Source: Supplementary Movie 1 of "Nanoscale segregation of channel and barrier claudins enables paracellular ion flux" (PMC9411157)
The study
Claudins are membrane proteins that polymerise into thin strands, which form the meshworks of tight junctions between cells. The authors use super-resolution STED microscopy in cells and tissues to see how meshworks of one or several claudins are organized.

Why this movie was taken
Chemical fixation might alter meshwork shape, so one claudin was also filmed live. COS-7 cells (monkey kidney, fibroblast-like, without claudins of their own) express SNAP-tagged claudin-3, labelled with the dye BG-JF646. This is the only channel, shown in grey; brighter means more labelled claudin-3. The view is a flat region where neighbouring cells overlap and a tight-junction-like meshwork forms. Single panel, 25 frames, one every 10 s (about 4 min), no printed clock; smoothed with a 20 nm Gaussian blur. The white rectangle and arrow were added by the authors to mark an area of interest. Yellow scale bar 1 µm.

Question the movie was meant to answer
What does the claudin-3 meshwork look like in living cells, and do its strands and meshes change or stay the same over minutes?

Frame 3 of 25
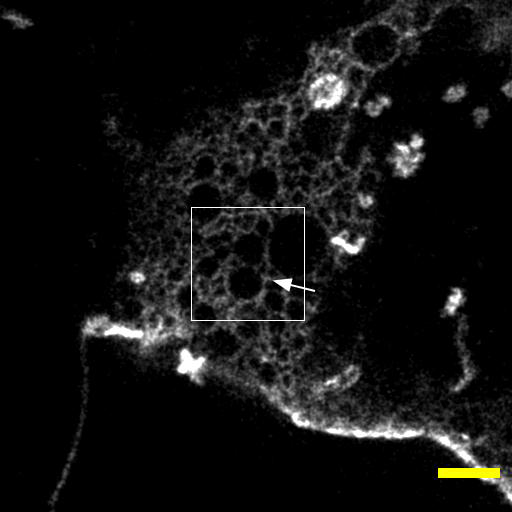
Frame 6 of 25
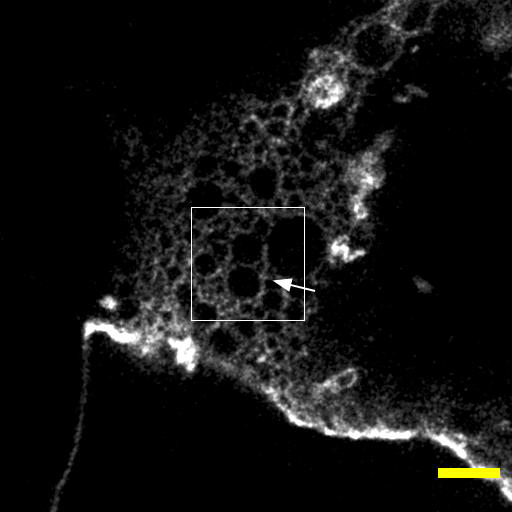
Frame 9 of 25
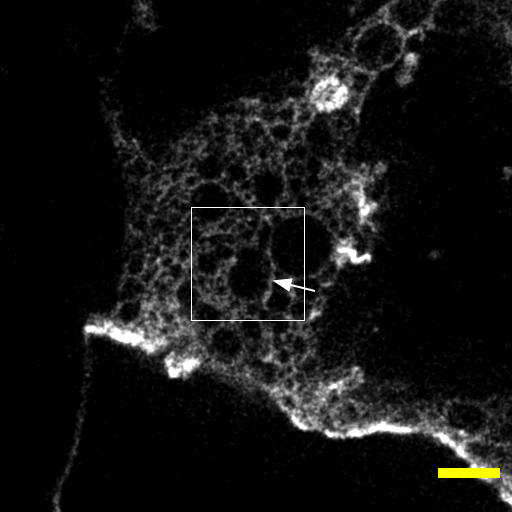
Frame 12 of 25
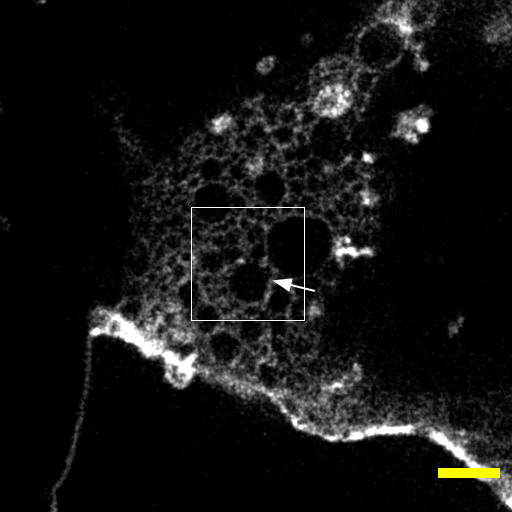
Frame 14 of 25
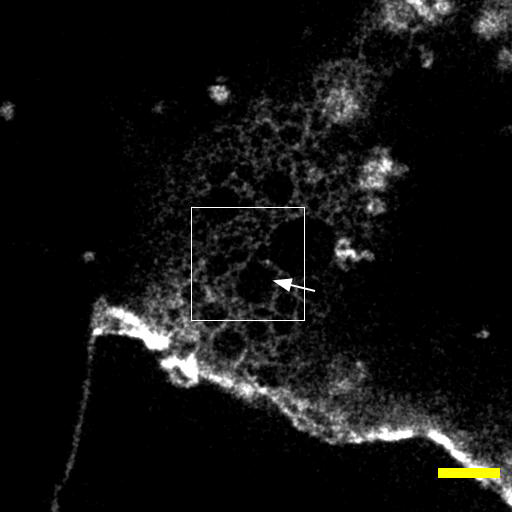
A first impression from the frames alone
One strand opens, appears whole again, then is lost within 10 s and two meshes become one. Seen: the strand looks interrupted in frame 5, crosses again in frames 6 and 7, and is absent from frame 8 onward while neighbouring strands stay visible, so the loss is not general fading. Established: live claudin-2 strands in fibroblasts break and anneal (PMC7946388), so breakage itself is known. Inference: losing the same link twice suggests a weak site, with rejoining that worked once and then failed. The first opening rests on a single noisy frame.

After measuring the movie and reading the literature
A claudin strand vanishes, merging two meshes
In the one living-cell movie available, one thin claudin-3 strand between two holes about half a micrometre wide disappeared between two frames 10 s apart and the holes became one; a possible earlier opening of the same strand rests on one noisy frame and may not be a break.

The limits come first. There is one movie, one strand and one focal plane, so neither axial movement nor repeated failure of a site can be tested.

Claudin strands in flat cell overlaps enclose round holes. Inside the authors' box a short link separates two holes roughly 0.45 µm wide. Its loss is real in the pixels: the lowest barrier between the holes is 12-23 grey levels in frames 1-4 and 15-22 in frames 6-7, then 0.5 and 1.5 in frames 8-9. The band keeps about a fifth of its signal while five adjacent walls keep half or more. Two holes of 562 and 472 pixels become one of 1247, later about 860. None of 492 other followed links, at 123 sites, fell as low for two frames running. Movement is only 0.2 px locally at the step of loss, but 1.6-2.8 px one frame later, so subsequent reshaping may be partly passive. Whether the polymer snapped, detached or disassembled is not seen. A bright spot near the left end grows afterwards, but was present before.

The earlier opening is much weaker. In frame 5 the barrier falls to 3.1 and the holes join. The gap is about one resolution width and faint signal crosses most of it. My first control found no equal dip, but it had missed the target itself; the corrected one finds 1 of 425 link-triplets dipping as deep and recovering, and 9 of 425 coming near. Links between large holes, the closest comparison, drop that low in 3 of 63 steps. Summed-signal dips of this size occur in 17 of 591 windows. Because the strand was picked after its fate was known, I read frame 5 as probably thinning or few photons, and the "weak site that healed once" as an untested idea.

The main event is published. Fig. 1e shows this box from the frame I match to frame 6, and its legend names a strand break followed by fusion of two meshes. A referee suspected motion and the authors replied with the full movie; the shifts support the authors for the break itself. Fig. 3e and Supplementary Figs 1d and 5i,j hold only stills. What the figure leaves out is frame 5. Strand breaking and annealing is already reported for live claudin-2, so even a confirmed reopening would only extend known behaviour to claudin-3.

Movies at 1-2 s per frame with z-sections, comparing dips in links that later break and links that do not, would decide it.

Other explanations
1) Frame 5 is low photon count, patchy label or sub-resolution thinning of a dim strand: about 65%. For: one frame, gap about one resolution width, faint signal across it, frame 3 also dips to 12, 3 of 63 large-hole links dip as low, strand chosen after its fate was known. Against: only 1 of 425 triplets dips as deep and recovers.
2) Strand tilts out of focus: about 15% for frame 8, untestable without z. Against: adjoining walls stay bright and the merged hole rounds and shrinks.
3) Bleaching or drift: not supported for frame 8. 
4) Movement of the whole sheet, as a referee suspected: not supported for the step 7 to 8 (local shift 0.2 px), but real from frame 8 to 9 (1.6-2.8 px), so later reshaping may be passive.
5) True but unrelated breaks: weakest columns x about 247 in frame 5 and x about 242 in frame 7, close, but the strand moves.

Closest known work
Nearest: PMC9411157 (source, opened): the same break and mesh fusion is its Fig. 1e; left over as new is only the frame-5 dip, which I could not establish as a break.
PMC7946388 (review, opened): reports that in live claudin-2 strands in Rat-1 fibroblasts breaking and annealing are frequent (Van Itallie et al.); same behaviour, another claudin; primary paper not found or opened.
PMC11490706 (opened): live STED of SNAP-claudin-4 in COS-7 with strand remodelling; cites claudin addition at break sites; no repeat break of one link in passages read.
PMC6123731 (opened): live claudin-2 strands bend and rearrange; annealing only possible.
PMC10970134 (opened) and PMC11128289 (opened): reviews; no repeat break in the passages read.

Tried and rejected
First hole-pair null gave 20 triplets, too few. The second, of 157, reported no dip as deep, but it did not return the target's own frame-5 triplet, so it had failed its positive control; I replaced it with links followed by local re-centring, which recovers the target (frame 5 barrier 3.1, 19 target rows) and does find one equal dip elsewhere. Threshold 16 merges frame 3 with outside holes, so only 8-12 were used. Five smoothing widths keep both the dip and the loss, the dip shallower at more smoothing. Fixed-window band loss is confounded by movement. Searches for the Van Itallie and Sasaki primary papers failed; one guessed id was not in the collection.

